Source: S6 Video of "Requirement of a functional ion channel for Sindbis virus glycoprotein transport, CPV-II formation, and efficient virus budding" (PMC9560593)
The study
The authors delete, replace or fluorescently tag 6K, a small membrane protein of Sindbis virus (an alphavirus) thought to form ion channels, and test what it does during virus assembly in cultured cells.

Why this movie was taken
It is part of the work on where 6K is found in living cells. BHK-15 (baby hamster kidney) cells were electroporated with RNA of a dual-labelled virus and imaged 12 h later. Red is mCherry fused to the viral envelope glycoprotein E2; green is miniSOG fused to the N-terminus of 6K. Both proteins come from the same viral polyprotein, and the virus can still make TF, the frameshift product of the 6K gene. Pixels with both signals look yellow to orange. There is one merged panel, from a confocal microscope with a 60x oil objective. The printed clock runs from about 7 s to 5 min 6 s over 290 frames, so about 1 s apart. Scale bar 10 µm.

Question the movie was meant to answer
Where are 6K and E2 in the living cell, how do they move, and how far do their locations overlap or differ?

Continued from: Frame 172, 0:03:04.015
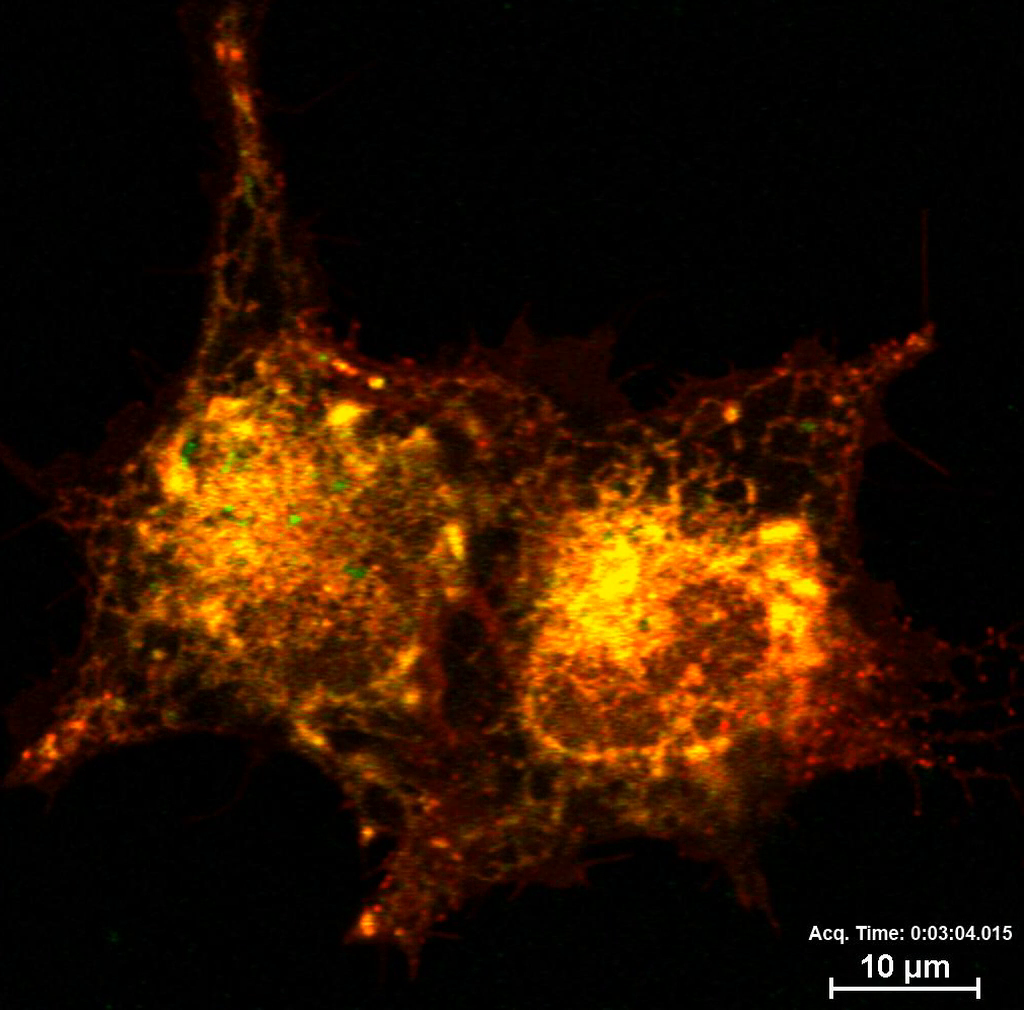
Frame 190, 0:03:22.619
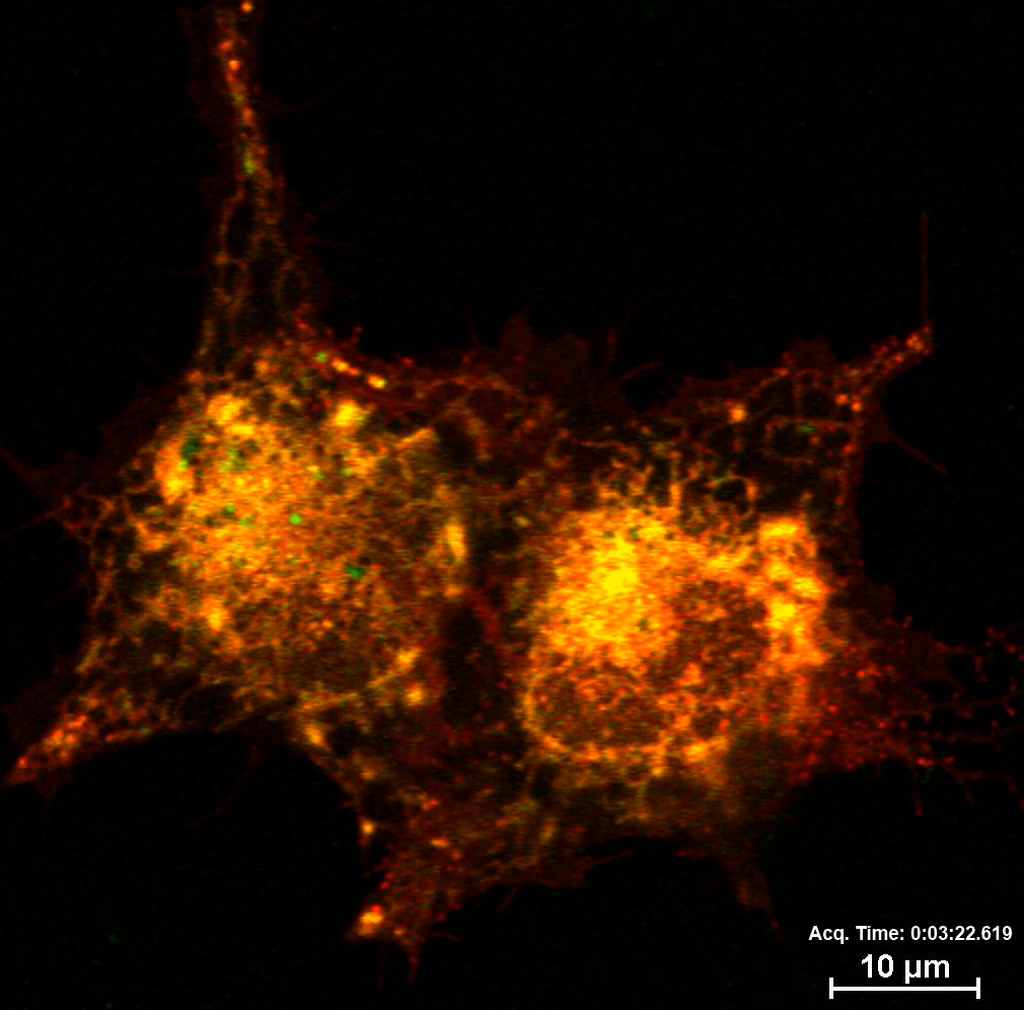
The 6K-rich structure in the upper process keeps moving away from the cell body and then stops. Within about 10 s it travels a further 1–2 µm, gathers into a spot carrying some E2, and stays there, close to where the inward-moving streak began. Together with that earlier slide, the 6K-rich signal has gone in and come back, which weakens any case for directed transport inward; opposing microtubule motors or an ER strand being drawn in and out would both do this.

In the right cell's upper network, the compact body carrying both proteins nearly stops after its earlier slide, while tubules around the neighbouring 6K spot rearrange into a clearer loop. Such stop-and-go motion suits a carrier or an ER knot equally well.

Most 6K patches over the left nucleus remain anchored, but one on its upper side fades and leaves only small specks, so not all are fixed; dispersal, defocus and bleaching all remain possible. The shared ER again looks more E2-weighted, as continued miniSOG bleaching predicts. The long E2-bearing filament holds its position, while the ruffle's sheet thins between spikes, still without visible 6K.

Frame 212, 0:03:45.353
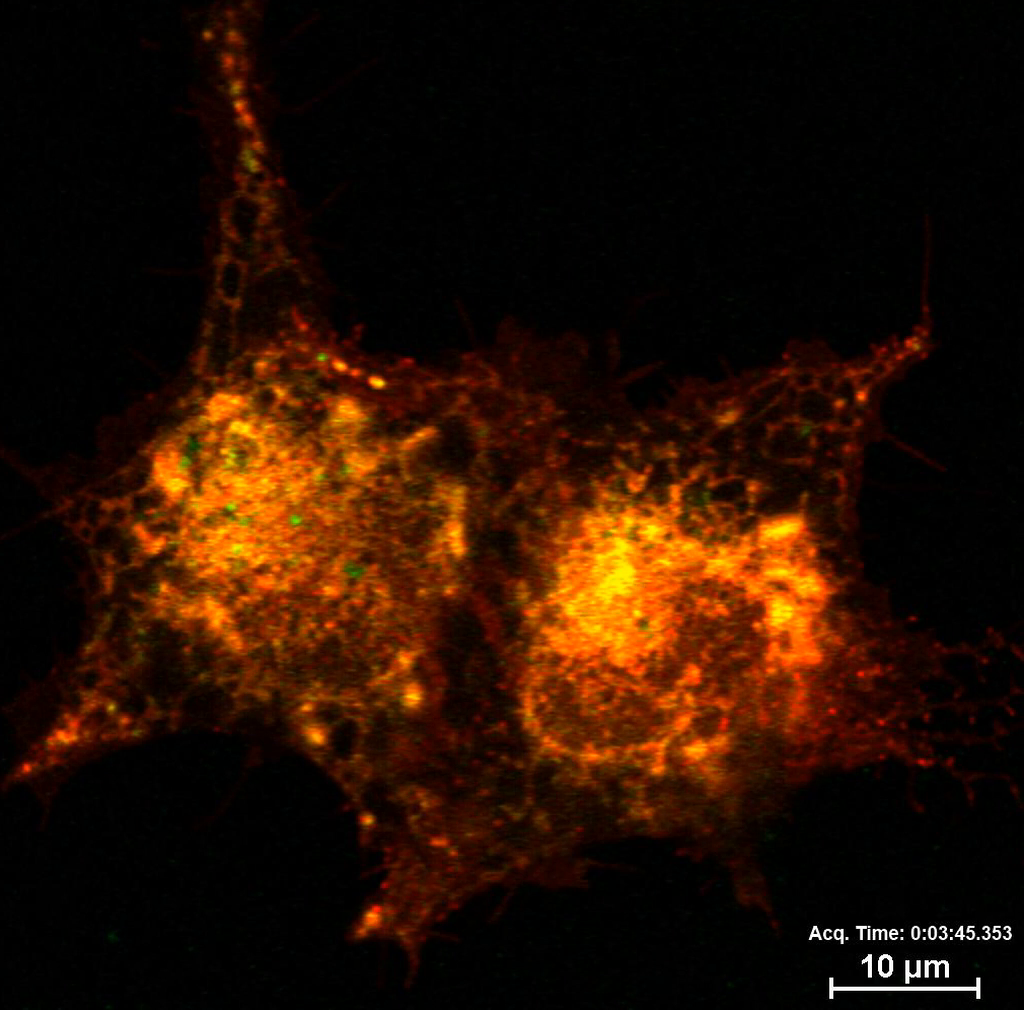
The ER keeps rearranging into rings around excluded spaces, with miniSOG-6K and E2-mCherry still in the same membranes. In the upper process, narrow loops widen into rounder gaps, while the 6K-rich spot stays parked. Below the left nucleus, a round gap clears within about 4 s and persists, close to where an earlier gap had closed; a vacuole or other organelle there may push the ER aside whenever it lies in this plane.

Over the left nucleus, the small 6K specks left when a patch faded stay at the edges of a small dark space, so that patch's fading need not mean its 6K dispersed. The other main patches stay anchored.

In the right cell's upper network, the compact body drifts back about 0.6 µm, then loosens and lengthens while nearby loops multiply. It could be an ER knot unfolding or a carrier briefly out of focus. In the lower-left process, a 6K-rich spot containing some E2 returns within about 7 s almost exactly where the earlier one faded, then stays put. A return to the same place suggests refocusing of one anchored structure rather than new traffic. The E2-bearing ruffles and filament still show no visible 6K.

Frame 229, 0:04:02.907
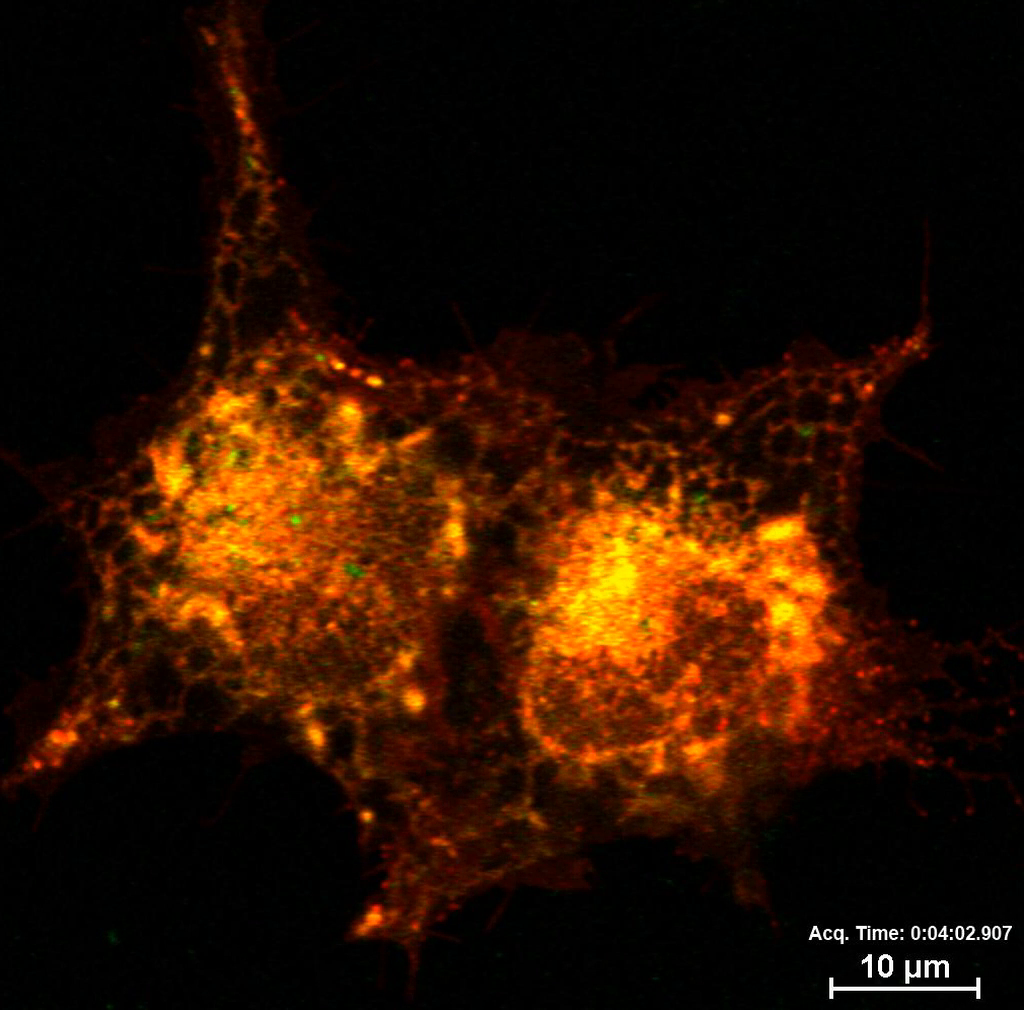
The ER keeps changing shape around 6K-rich structures that mostly stay where they are. Over the left nucleus, the 6K specks where a patch had faded lose their sharp outline around the small dark space and look more like a diffuse patch again. So the earlier fading did not mean lasting dispersal of 6K; a small deformation or depth change in the surrounding membrane is more likely. The central 6K spot and the larger patch about 5 µm from it again hold position.

Along this cell's outer flank and near the base of the upper process, shared ER opens into more distinct gaps, still without separating miniSOG-6K from E2-mCherry.

In the right cell's upper network, the compact body rounds up again almost in place, which fits a structure briefly out of focus at least as well as an ER knot that unfolded and refolded. The 6K-rich patch in the network beside it also brightens in place. Another, above the perinuclear mass, becomes clearer despite continued bleaching, so focus or local redistribution contributes.

Along the upper margin, E2-bearing ruffles and spikes continue changing without visible 6K.

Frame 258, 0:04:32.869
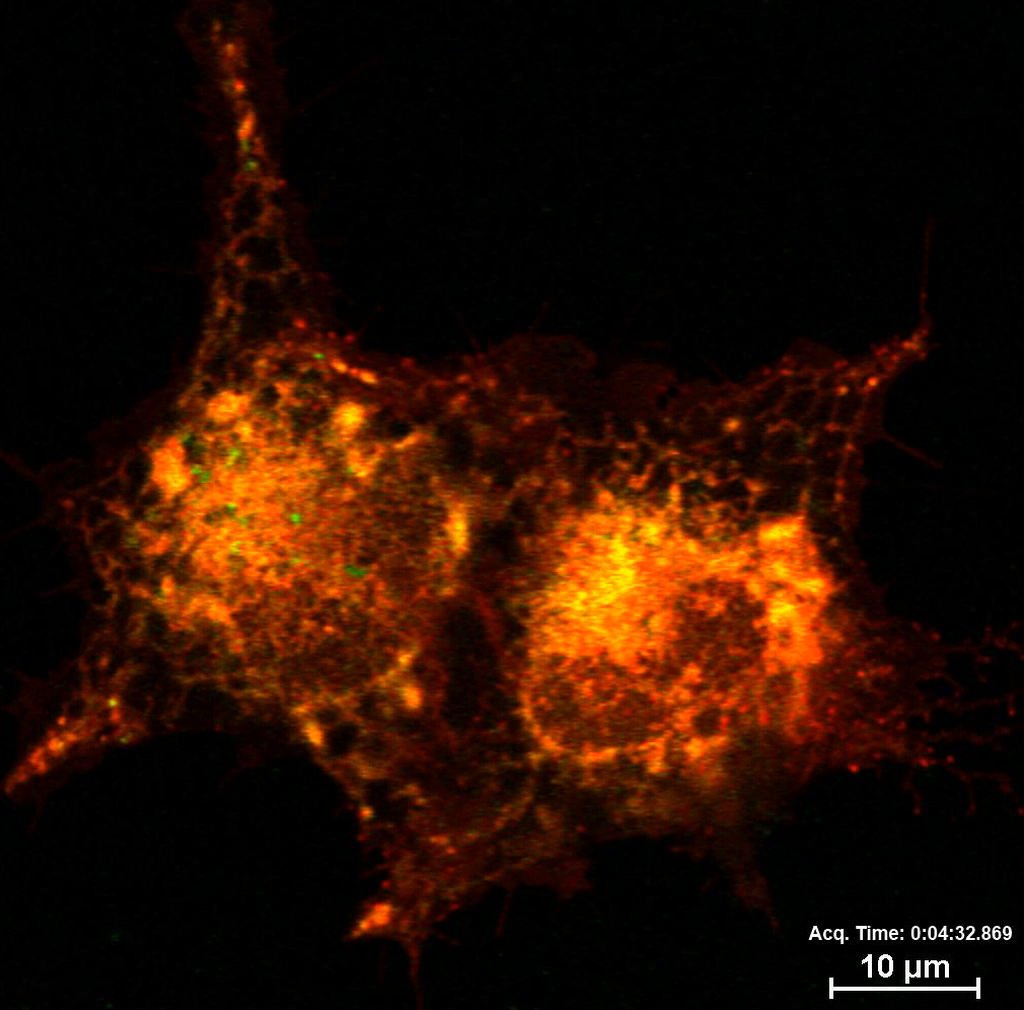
Some 6K-rich structures are durable and others come and go. Over the left nucleus, the central spot and the larger patch keep their places for another 30 s. A fainter spot about 3 µm from the central one brightens over about 20 s and then fades again. A pair of patches at the upper-left flank appears within about 8 s and stays clear. Gaining contrast as miniSOG bleaches suggests focus or local accumulation, with no visible inward traffic. In the right cell, the patch above the perinuclear mass disappears, so its earlier clarity was temporary, and the network patch, traceable since the first frames, fades within the last few seconds.

That network's polygons stretch into longer strands, probably pulled along microtubules, and the compact two-protein body dims after drifting under 1 µm. The shared ER becomes still more E2-weighted.

Upper-margin spikes largely disappear as the E2-bearing sheet broadens into lobes, consistent with continuing actin-driven ruffling.

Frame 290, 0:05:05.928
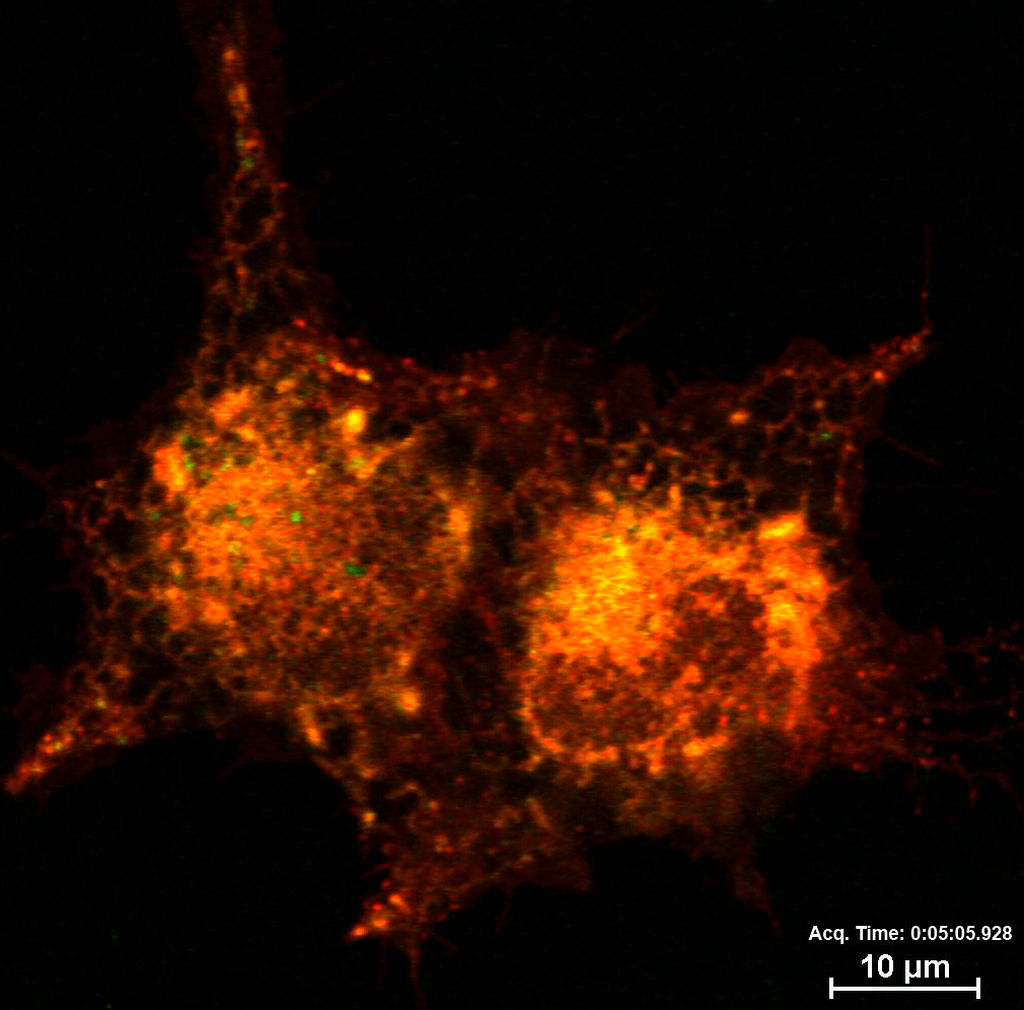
The infected cells end the movie with the same division of cargo: miniSOG-6K and E2-mCherry share a restless ER, while the surface shows E2 with little or no visible 6K. Over the left nucleus, the central 6K spot and the larger patch have barely moved, whereas the fainter spot nearby is lost, so only some of these structures are durable. Since the start the central spot has lost only about a fifth of its signal and the larger patch about half, against more than 60% in the ER. The central spot therefore does not bleach like the miniSOG-6K around it, and an autofluorescent body is at least as likely as stored 6K.

At that nucleus's edge facing the neighbour, a compact membrane body carrying both proteins loosens over about 15 s into a diffuse band, through ER rearrangement or a depth change. In the right cell's upper network, long strands return to rounder polygons, so their earlier stretching was reversible. The two-protein body is clear again, within 1 µm of its earlier place. A 6K-rich spot sharpens near the outer margin, about 1.5 µm from where the network patch had faded, and is probably that patch displaced.

E2-bearing lobes thin and a spike emerges late, as ruffling continues. The shared ER dims in 6K, probably by bleaching, so low surface 6K cannot be called absence now, though the sheet was already 6K-poor before bleaching.

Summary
Two BHK cells are making Sindbis envelope, with miniSOG-6K and E2-mCherry sharing the ER and only E2 clearly seen at the surface. This fits what is known of alphaviruses: both proteins enter the ER from one polyprotein, are cut apart, and E2 goes on through the Golgi to the budding membrane. In Ross River virus infection too, 6K stays mainly in the ER while E2 also reaches the surface [PMC12197650].

From 0:07 to 5:05 both proteins stay in the same tubules, nuclear rims and dense perinuclear membrane while that ER constantly remodels. Its polygons reopen, loops form in the upper process (1:59–3:45), and the left nucleus's lower rim breaks into clumps by 2:39. Small 6K-rich structures behave differently: two over the left nucleus barely move for five minutes. In the upper process a 6K-rich streak slides about 7 µm toward the cell body by about 2:25, and from about 2:41 to 3:12 a streak, probably the same one, moves 5–6 µm back out and parks. Others hold one place and dim or return, as if passing through focus. One compact body carrying both proteins advances about 6 µm in bouts between about 1:18 and 3:23, fastest around 2:43–2:54. E2-bearing sheets ruffle throughout and spread most up to about 2:19, probably driven by actin. ER 6K falls by about 60%, probably through miniSOG bleaching, since E2 falls little.

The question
The movie answers partly. 6K and E2 overlap extensively in ER and perinuclear membrane and move together as it remodels, in every frame. They differ at the surface, where sheets, protrusions and many puncta carry E2 with little visible 6K. At 0:07, before bleaching, the sheet's 6K-to-E2 signal ratio is already about a fifth of the ER's. They also differ in the 6K-rich patches, which hold little visible E2 (0:07, 3:45, 5:05). Some peripheral puncta carry both, so some 6K may leave the ER. Longer movements occur but are bidirectional or intermittent, so they do not show export of 6K. Bleaching, saturation and the lack of organelle markers prevent showing that 6K is absent from the surface or naming its compartments.

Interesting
First, the central 6K-rich spot over the left nucleus loses only about a fifth of its signal while ER 6K loses over 60%; a larger patch loses about half. Comparable slow-bleaching puncta appear in this study's ER-marker movie (S3) in neighbouring cells without visible labelled ER. Autofluorescent lysosomes are therefore a strong explanation for the central spot, though protected 6K is not excluded. I am confident these structures persist, but not of their identity. Imaging cells infected with E2-mCherry virus lacking miniSOG, plus lysosome markers and antibody to 6K, would distinguish these.

Second, the left nucleus's smooth lower rim of ER breaks into clumps and rounded bodies by 2:39–3:45. Excited miniSOG is known to make singlet oxygen [PMC3071375], so light damage is possible, as are ordinary remodelling and focal drift. The change is clear, its cause a guess. Compare light doses, with and without miniSOG, in z-stacks with an independent ER marker.

Third, E2 coats ruffles and a filament about 8 µm long, visible from about 2:45 to the end. Such extensions might aid spread between cells or simply display surface E2. I am confident of E2 there, unsure of function. Compare uninfected cells, label actin and capsid, and inhibit actin while measuring spread.

